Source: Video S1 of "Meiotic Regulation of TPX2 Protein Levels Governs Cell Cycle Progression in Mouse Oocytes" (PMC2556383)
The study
The authors change the amount of TPX2, a target of the small GTPase Ran, in mouse oocytes going through meiotic maturation in culture, and test what it does in the assembly of meiotic spindles, which form without centrioles.

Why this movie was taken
It is the low-expression condition of an experiment comparing different levels of added TPX2. An oocyte from an OF1 mouse, arrested in prophase I, was injected with cRNA encoding YFP-tagged human TPX2, then allowed to resume maturation. The endogenous TPX2 is still present. Top: transmitted light. Bottom: YFP signal (grey), reporting the tagged TPX2, which the authors also use to follow spindle assembly. Widefield, 20x objective, one image every 15 min; the printed clock gives hours after germinal vesicle breakdown (GVBD, nuclear envelope breakdown), from 0 to 12 h. No scale is given. The green strip at the right edge is not explained.

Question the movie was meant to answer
With a low level of added YFP-TPX2, where does the protein go over time, and how does meiotic maturation proceed?

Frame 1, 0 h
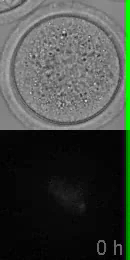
The cell is a fully grown mouse oocyte inside its zona pellucida, leaving prophase I arrest. Normally, rising CDK1–cyclin B activity breaks down the nucleus (the germinal vesicle), and microtubules grow around the condensed chromosomes. Lacking centrioles, the oocyte relies on acentriolar microtubule-organizing centres and on Ran-GTP made near chromatin. In other systems, Ran-GTP frees TPX2 from importins, so TPX2 can promote microtubule nucleation and activate Aurora A. The spindle then becomes bipolar and moves to the cortex, where a very unequal division expels the first polar body before arrest in metaphase II. The experiment asks where a small extra dose of TPX2 goes, and whether maturation still proceeds on top of the endogenous protein.

The oocyte has just entered meiosis I: no nuclear outline or nucleolus is visible among the cytoplasmic granules, and no polar body has formed. YFP-TPX2 is scarce, but already concentrated in a faint, elongated central patch, probably where the nucleus was, with a brighter spot at one end. The patch could be protein formerly held in the nucleus, or TPX2 binding the first microtubules; the spot may be an organizing centre. Widefield blur at 20x cannot separate these, and no spindle is recognizable yet.

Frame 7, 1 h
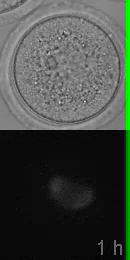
TPX2 is being organized into an early microtubule array, still in the oocyte's centre. The single TPX2-rich spot first brightened, then spread into a broad, curved zone along one end and side, while the opposite end developed its own focus, leaving a dimmer middle. This persistence and remodelling argue against leftover nuclear protein, which should disperse within minutes once the envelope is gone, and favour TPX2 bound to microtubules.

The two enriched ends are probably clusters of organizing centres around the chromosomes. They need not be finished poles: mouse oocytes usually take several hours to sort microtubules into a bipolar spindle, and here the ends are broad and unequal. The signal on the array nearly doubles over these 1.5 h, which could reflect recruitment, new translation from the cRNA, or both, although an unsteady image baseline makes the figure approximate.

In transmitted light, the matching central region becomes smoother, as expected if the growing array excludes granules, though a focus shift may contribute. A small ring beside it remains unidentified.

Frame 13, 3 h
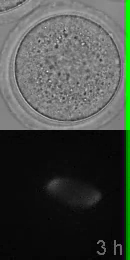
The oocyte has turned its lopsided array into a recognizable bipolar spindle. By about 2 h the TPX2-rich curve along one side had thinned and the array had become an elongated barrel. Change then slowed: the barrel lengthened a little to about half the oocyte's diameter, and its two TPX2-rich ends became more alike and better defined. They now look like genuine poles, though still broad.

In mouse oocytes, organizing centres are sorted to opposite ends as kinesin-5 slides antiparallel microtubules apart, while dynein and NuMA gather minus ends. Similar sorting probably drives this elongation. TPX2's polar enrichment fits the poleward transport described in other spindles; the dimmer middle is probably where the unlabelled chromosomes sit.

The surrounding cytoplasm stays dark, so detectable TPX2 is almost all on the spindle and this low dose has not produced visible extra asters. The spindle remains central: migration has not clearly begun.

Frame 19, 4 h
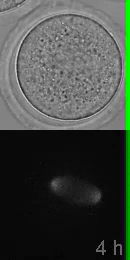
The oocyte is refining its bipolar spindle rather than reshaping it. TPX2 at the two ends gathers into smaller, brighter caps at both poles together over the first 45 min; the pole farther from the cortex then stays compact while the nearer one loosens slightly. The total TPX2 on the spindle changes little, so this is mostly redistribution along existing microtubules rather than new binding. The spindle also narrows a little and its length holds, so the net elongation seen earlier has stopped. In other spindles, dynein and NuMA cluster minus ends while TPX2 is carried poleward. A similar balance against kinesin-5 sliding probably tightens these poles, although focus changes could affect their apparent sharpness.

The spindle barely moves relative to the oocyte's edge, so migration to the cortex has still not clearly begun. The cell remains round with no polar body. In mouse oocytes this is typically prometaphase I, when chromosomes are still being aligned and attached while the anaphase-promoting complex is restrained; here the chromosomes are unlabelled. The cytoplasm remains dark, with no extra asters, so the low dose still appears compatible with ordered assembly.

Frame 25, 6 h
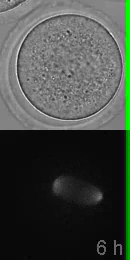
The oocyte is holding its spindle in a long meiosis I, with length about constant while the poles keep remodelling. TPX2 at the pole nearer the cortex gathers gradually into a small, brighter cap, while the opposite pole, the more compact one at 4 h, opens into a broad arc. The tightening noted at 4 h was therefore not permanent there. Mouse poles lack centrioles, so their width probably depends on how organizing centres and minus ends are clustered at each end. Slight spindle tilt in widefield could exaggerate the difference.

The spindle drifts slightly toward the nearer cortex along its long axis, but by too little to establish migration. In other mouse oocytes, actin drives this movement, usually with the closer pole leading.

No polar body forms and the spindle stays intact, so anaphase has not begun. Chromosomes are probably still achieving stable attachments. TPX2 remains spindle-bound, without visible extra asters.

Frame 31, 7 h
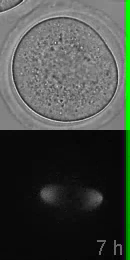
The oocyte has most likely entered anaphase I, and abruptly. For most of the 90 min since the last note the spindle only prepared: it narrowed, shortened slightly, regathered the broad inner pole and crept toward the nearer cortex by about 4% of the oocyte's diameter. Then, within about 15 min, its poles moved apart by roughly a third and TPX2 split into two polar masses with a nearly empty middle, while the total on the spindle stayed the same. The inner pole moved away while the cortical pole held its distance from the membrane, so this is pole separation rather than migration.

In other mouse oocytes, APC/C destroys securin and cyclin B1 once chromosomes are attached, freeing separase to cut arm cohesin. The chromosomes here are unlabelled, so their separation is inferred. The midzone probably still holds antiparallel microtubules sliding the poles apart, with little TPX2 on them.

At the same time the cortex flattens beside the spindle and begins to bulge ahead of its leading pole. In other mouse oocytes, falling CDK1 activity triggers formin-dependent F-actin that pushes the spindle outward, and protrusion first appears just after anaphase onset (PMC6168559), so this is probably its start; cortical actomyosin may contribute. No polar body has pinched off. The small dose has therefore not blocked meiosis I exit.

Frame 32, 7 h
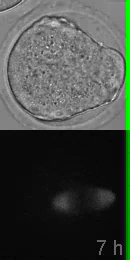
The oocyte is now pushing its anaphase spindle into the cortex to make a polar body, within about one imaging interval. The two TPX2 masses keep about the same spacing while both shift toward the bulge, by about 15% of the oocyte's diameter relative to the rear membrane, and the outer pole closes on the cortex. Pole separation has therefore paused, and the whole spindle is translocating: the migration missing earlier happens mostly after anaphase onset. Other mouse oocytes make a similar second movement, of about 12% of their diameter, and it can compensate when earlier migration fails (PMC6168559).

The cortex bulges strongly around the outer pole, the flanks pull away from the zona, and the surface ruffles. In those oocytes formin-made cytoplasmic F-actin drives the spindle outward; here actomyosin contraction of the flanks probably adds force, but neither is labelled. A shoulder on one side may mark an early furrow, but no polar body has been cut off.

TPX2 is more diffuse at both poles, with the midzone still nearly empty. The peaks fall by a fifth to a third, but the total on the two masses falls only by about 7%, so spreading or defocus explains most of the dimming. Loosening as CDK1 and Aurora A activity fall is possible; large-scale APC/C-driven destruction is unlikely.

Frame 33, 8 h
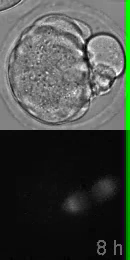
The oocyte has carried out its unequal division: a deep furrow now separates a much smaller first polar body from the cell. A RhoA-driven actomyosin ring probably closed around the spindle midzone, since the cleft runs between the two TPX2 masses, leaving one in the polar body and one just inside the oocyte's cortex. Abscission itself is too fine to see here.

The masses have moved only slightly closer together, as both shift and the inner one travels toward the furrow, and their axis has tilted. The anaphase spindle is probably compacting and swinging as the ring closes. The inner mass has regathered a brighter core on its far side, while the polar body's mass stays dim and even, with no clear TPX2 band at the midbody. Together they still hold about 85% of the signal seen at anaphase onset, which argues against wholesale destruction of the tagged protein.

The main body has rounded up again, but broad, clear blebs swell from its surface beside the furrow. The polar body is also smooth and granule-poor, with a smaller granular lobe. High cortical tension probably drives fluid cytoplasm into these weak spots.

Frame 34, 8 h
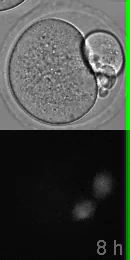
The oocyte has settled after cytokinesis, and its cortex has relaxed within about one 15 min interval. The broad blebs are gone, and the main body is smooth and round except where the polar body dents it. New actin probably assembled under the bulging membrane and pulled it back, while contractility fell as RhoA activity declined. The polar body keeps its size and gains visible granules, with small vesicle-like lobes at its base that may be pinched-off blebs or fragments.

TPX2 remains in two masses, one in each cell, now more compact and oval. Their spacing changes little, but their axis swings further as the inner mass moves along and closer to the oocyte's cortex. They may still be joined by a midbody, although no TPX2 bridge is visible, so abscission remains unresolved.

In mouse oocytes, CDK1 activity climbs again without an intervening interphase. The inner mass is therefore probably the start of the meiosis II spindle, but it is not yet recognizably bipolar.

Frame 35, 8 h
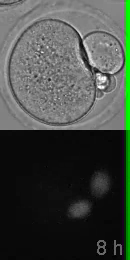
The oocyte is in the quiet stretch after its first division, while the polar body finishes rounding up as a separate-looking cell. Its base has smoothed, and a narrow, continuous cleft now runs along the oocyte's flattened flank. The small lobes beside it are more distinct from the polar body, and one has become strongly refractile. They are probably blebs or fragments left by cytokinesis, possibly degenerating, though focus may add to the contrast.

TPX2 stays in two oval masses of similar brightness and almost unchanged spacing. They shift together by a small amount, as the oocyte's nearby edge also does, so the inner mass gains little on the cortex. It is slightly more elongated, compatible with early meiosis II spindle assembly, but no separate poles are resolved. In the polar body, a smoother, granule-poor centre roughly matches its TPX2 mass, suggesting that it retains a microtubule array too. Such persistence fits CDK1 activity returning without interphase, but neither CDK1 nor the chromosomes is labelled.

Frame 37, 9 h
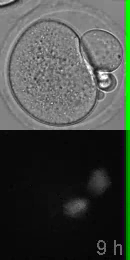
The oocyte is probably turning its retained TPX2 mass into a meiosis II spindle, while the polar body's mass falls behind. The inner mass is a little longer, with TPX2 more concentrated at the end facing the cortex and fading toward the other. It is also brighter than its sister, which looks dimmer and more ragged. The oocyte holds most of the cytoplasm and so most of the cRNA and spindle material, which could favour its array, though the polar body's array may simply be defocused. Two distinct poles are still not resolved.

The inner mass draws back slightly from the cortex, and the two masses move a little farther apart, so any midbody link is not holding them at a fixed distance. Its long axis points steeply toward the membrane. Metaphase II spindles in mouse usually lie parallel to the cortex, so this one is probably immature.

The polar body now sits closely against the oocyte's flank. The cleft's reversed contrast is probably focus, and the refractile fragment persists.

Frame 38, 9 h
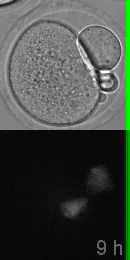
The oocyte's own TPX2 array is still being remodelled and has not become a stable meiosis II spindle. The mass has changed from an oval into a wedge, broad and brightest deeper in the cytoplasm and tapering toward the polar body. The cortex-facing enrichment noted earlier was therefore temporary, not an established pole. Microtubules are probably fanning out at the inner end while organizing centres and minus ends are re-sorted, although spindle rotation in widefield could give a similar outline.

The polar body's mass spreads and stays dimmer, suggesting a looser array, though defocus remains possible. The two masses separate slightly more as the inner one shifts deeper and the polar body edges outward, again arguing against a rigid midbody link.

The oocyte's dented flank straightens against a flattened polar-body face. Recovering cortical tension in both cells could produce this close fit. The low TPX2 dose still produces no visible extra asters.

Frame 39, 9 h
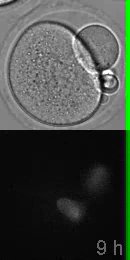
The oocyte's TPX2 array now looks more like a meiosis II spindle. The wedge has become a smooth, compact oval, and its long axis has turned from pointing at the polar body to lying roughly along the neighbouring cortex, the usual arrangement in mouse metaphase II. Microtubules have probably been re-sorted into a more ordered array, by rotation of the whole structure, by growth along a new axis, or both. TPX2 is brighter at one end, but two matched poles are not resolved, so bipolarity is likely rather than shown. The array stays a little inside the cortex.

The polar body's TPX2 is fainter and blurred into a cloud, which supports the earlier suggestion that its array is loosening, although defocus could contribute.

The oocyte's flank rounds out, and the polar body's edge now appears to overlap it in a lens-shaped zone, probably because the two cells press together or the polar body tilts over the oocyte; a focus change may exaggerate this.

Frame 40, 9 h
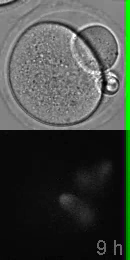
The oocyte's meiosis II spindle is becoming bipolar. Its compact TPX2 oval now appears about a third longer, with a small bright cap at the deeper end, a broader, dimmer cloud at the end nearer the cortex and a weaker middle. The total TPX2 on it hardly changes, so material has been spread along the axis rather than added. Sorting of minus ends and organizing centres outward, probably by kinesin-5 sliding, would produce this, with the unlabelled chromosomes between the ends. A spindle already elongating out of the plane and now turning into view could look the same, and the cell's granule pattern does change more between frames here than it did before anaphase, as a slow roll or focus shift would cause. The brighter end has switched since the last frame, so neither pole is settled. The axis now runs obliquely to the cortex, so the parallel metaphase II arrangement is not established.

The polar body's cloud has resolved into a faint band with two lobes. This weakens my earlier reading of simple loosening: its array may be attempting bipolar organization too, or be fragmenting.

The oocyte's flank keeps rounding out and its overlap with the polar body widens slightly, probably as the polar body tilts over it within the confining zona.

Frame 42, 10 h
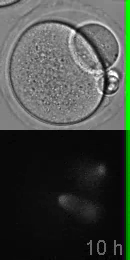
The oocyte is holding its meiosis II spindle in a two-ended form while the polar body's array keeps changing. The bright TPX2 cap stays at the deeper end throughout this half hour, so that end now behaves like a steadier pole than I suggested earlier. The opposite end gathers slightly from a diffuse cloud into a broad spot, and the middle stays weak, as expected if microtubule minus ends are clustering on either side of the unlabelled chromosomes. That end swings closer to the cortex while the cap barely moves, turning the axis more end-on to the membrane. Anchoring parallel to the cortex, typical of mouse metaphase II, is therefore still not shown.

In the polar body, TPX2 first spreads into an irregular cloud, then shows a compact outer focus with only a faint haze toward the oocyte. Its array is probably unstable, perhaps collapsing around one organizing centre, although tilt could hide a second pole. The polar body's overlap with the oocyte widens only slightly.

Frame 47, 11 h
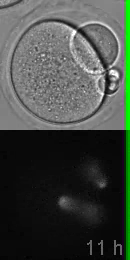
The oocyte is holding its meiosis II spindle in place while adding TPX2 to it, and the polar body's array keeps tumbling. The TPX2 signal on the oocyte's spindle rises by about a quarter over these 75 min and its length grows only slightly, while the polar body's total barely changes. Continued translation from the cRNA, retained mostly in the large cell, probably supplies this; in other mouse oocytes the endogenous protein also rises overall during maturation and is higher in metaphase II than at GVBD (PMC9769001). The deeper TPX2 cap barely moves and becomes rounder and brighter. The cortex-facing end stays broad and diffuse, so that pole is probably loosely clustered or tilted out of focus. The axis still points toward the membrane, so anchoring parallel to the cortex has not occurred. The oocyte does not enter a second anaphase, consistent with approach to metaphase II arrest, in which Emi2 normally restrains APC/C, but chromosome alignment is not visible.

In the polar body, the compact TPX2 focus shifts repeatedly between frames, ending near the base, with a faint tail extending away from it. That persistent two-sided form weakens my suggestion of collapse around one organizing centre: the array is probably an elongated spindle turning freely, or its poles alternate in strength or focus. The small cell may lack stable cortical anchorage. The oocyte's cytoplasm still shows no extra asters.

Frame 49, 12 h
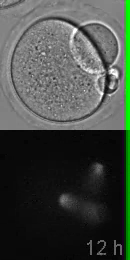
The oocyte ends the movie with a persistent meiosis II spindle that is still gaining TPX2. Its deeper cap stays put, and the cortex-facing end stays broad, perhaps slightly more gathered, with a dim middle. Spindle length barely changes and no second polar body forms, consistent with metaphase II arrest. The spindle still points obliquely toward the membrane, however, and chromosome alignment is unlabelled.

The polar body's array keeps its sharp focus and diffuse tail while reorienting widely every interval: the focus moves from the base to the oocyte-facing side, then to the outer side with its tail pointing back. A spindle tumbling without firm cortical anchorage explains this best, although the last step could also be a smaller turn in which the opposite pole comes into focus.

Over 12 h, the low dose of TPX2 stayed on spindles, mostly toward their poles, without visible extra asters, while bipolar assembly, anaphase I and polar body extrusion all went ahead. In the study's high-dose movie, by contrast, TPX2 marks a large, branching array and no polar body forms by 14 h. Subtle timing effects of the low dose would still need matched controls.

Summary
A mouse oocyte builds its spindle without centrioles, from organizing centres and Ran-GTP signalling near chromatin, then divides very unequally. At 0 h YFP-TPX2 was faint in a central patch. By 1 h it marked two unequal ends of an early array, by about 2 h an elongated barrel, and by 3 h a recognizable bipolar spindle. From 3 to 6 h the length held roughly steady while TPX2 gathered at the poles and the spindle stayed near the centre. At clock 7 h the poles suddenly moved apart by about a third, with TPX2 in two polar masses, and the whole spindle was then pushed into a bulging cortex, probably by actin. By 8 h a furrow separated the first polar body, leaving one TPX2 mass in each cell. During 9 h the oocyte's mass passed through oval and wedge forms, then became two-ended. This probable meiosis II spindle persisted and gained TPX2 to 12 h without a second polar body, consistent with metaphase II arrest. The polar body's array kept reorienting.

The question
Low-level TPX2 goes to the spindle and stays there, mostly toward the poles (0–6 h). It splits with the poles at anaphase (7 h), enters both cells (8 h) and marks the meiosis II spindle (late 9–12 h). Maturation proceeds through bipolar assembly and polar body extrusion, with no visible extra asters. The study's high-dose movie differs sharply: TPX2 forms a large, branching array and no polar body appears by 14 h, which fits a dose effect, though each movie shows one oocyte. The movie answers localization and overall progression clearly for this oocyte. It answers only partly whether maturation is normal: chromosomes are unlabelled, depth is unresolved, and the final spindle points obliquely toward the cortex. The meiosis II spindle of the study's tubulin-labelled control oocyte does not lie flat along the cortex either, so this tilt need not come from added TPX2. Neither movie shows what TPX2 is required for.

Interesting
1. The spindle stays near the centre until anaphase, then translocates within about one 15 min interval by roughly 15% of the oocyte's diameter. In the tubulin-labelled control the leading pole is already close to the cortex by about 4 h. Published work describes an F-actin-driven second migration after anaphase onset that can compensate for failed early migration (PMC6168559). This oocyte probably relies on it; whether added TPX2 weakens the first phase is open. Label actin and chromosomes, and compare migration in many injected and uninjected oocytes.

2. The polar body's TPX2 array persists and reorients for hours while the oocyte's deeper pole barely moves. In the tubulin control the polar body shows irregular patches and no clear two-ended spindle. The small cell may keep CDK1 activity but lack cortical anchorage, and extra TPX2 might stabilize its microtubules. Reorientation is likely, though focus could mimic some turns. Use 3D imaging with tubulin and chromosome labels, with and without YFP-TPX2.

3. Spindle TPX2 rises through meiosis I, falls by less than a fifth through anaphase and cytokinesis although its peaks dim more, then climbs again on the oocyte's meiosis II spindle by more than half between 9 and 12 h. Spreading or defocus therefore explains much of the anaphase dimming, and large-scale destruction is unlikely. The later rise fits continued translation, and endogenous TPX2 also increases by metaphase II (PMC9769001). Confidence is moderate because single-plane widefield totals depend on focus. Measure whole-cell YFP in z-stacks, block translation or proteasomes, and test a degradation-resistant TPX2.

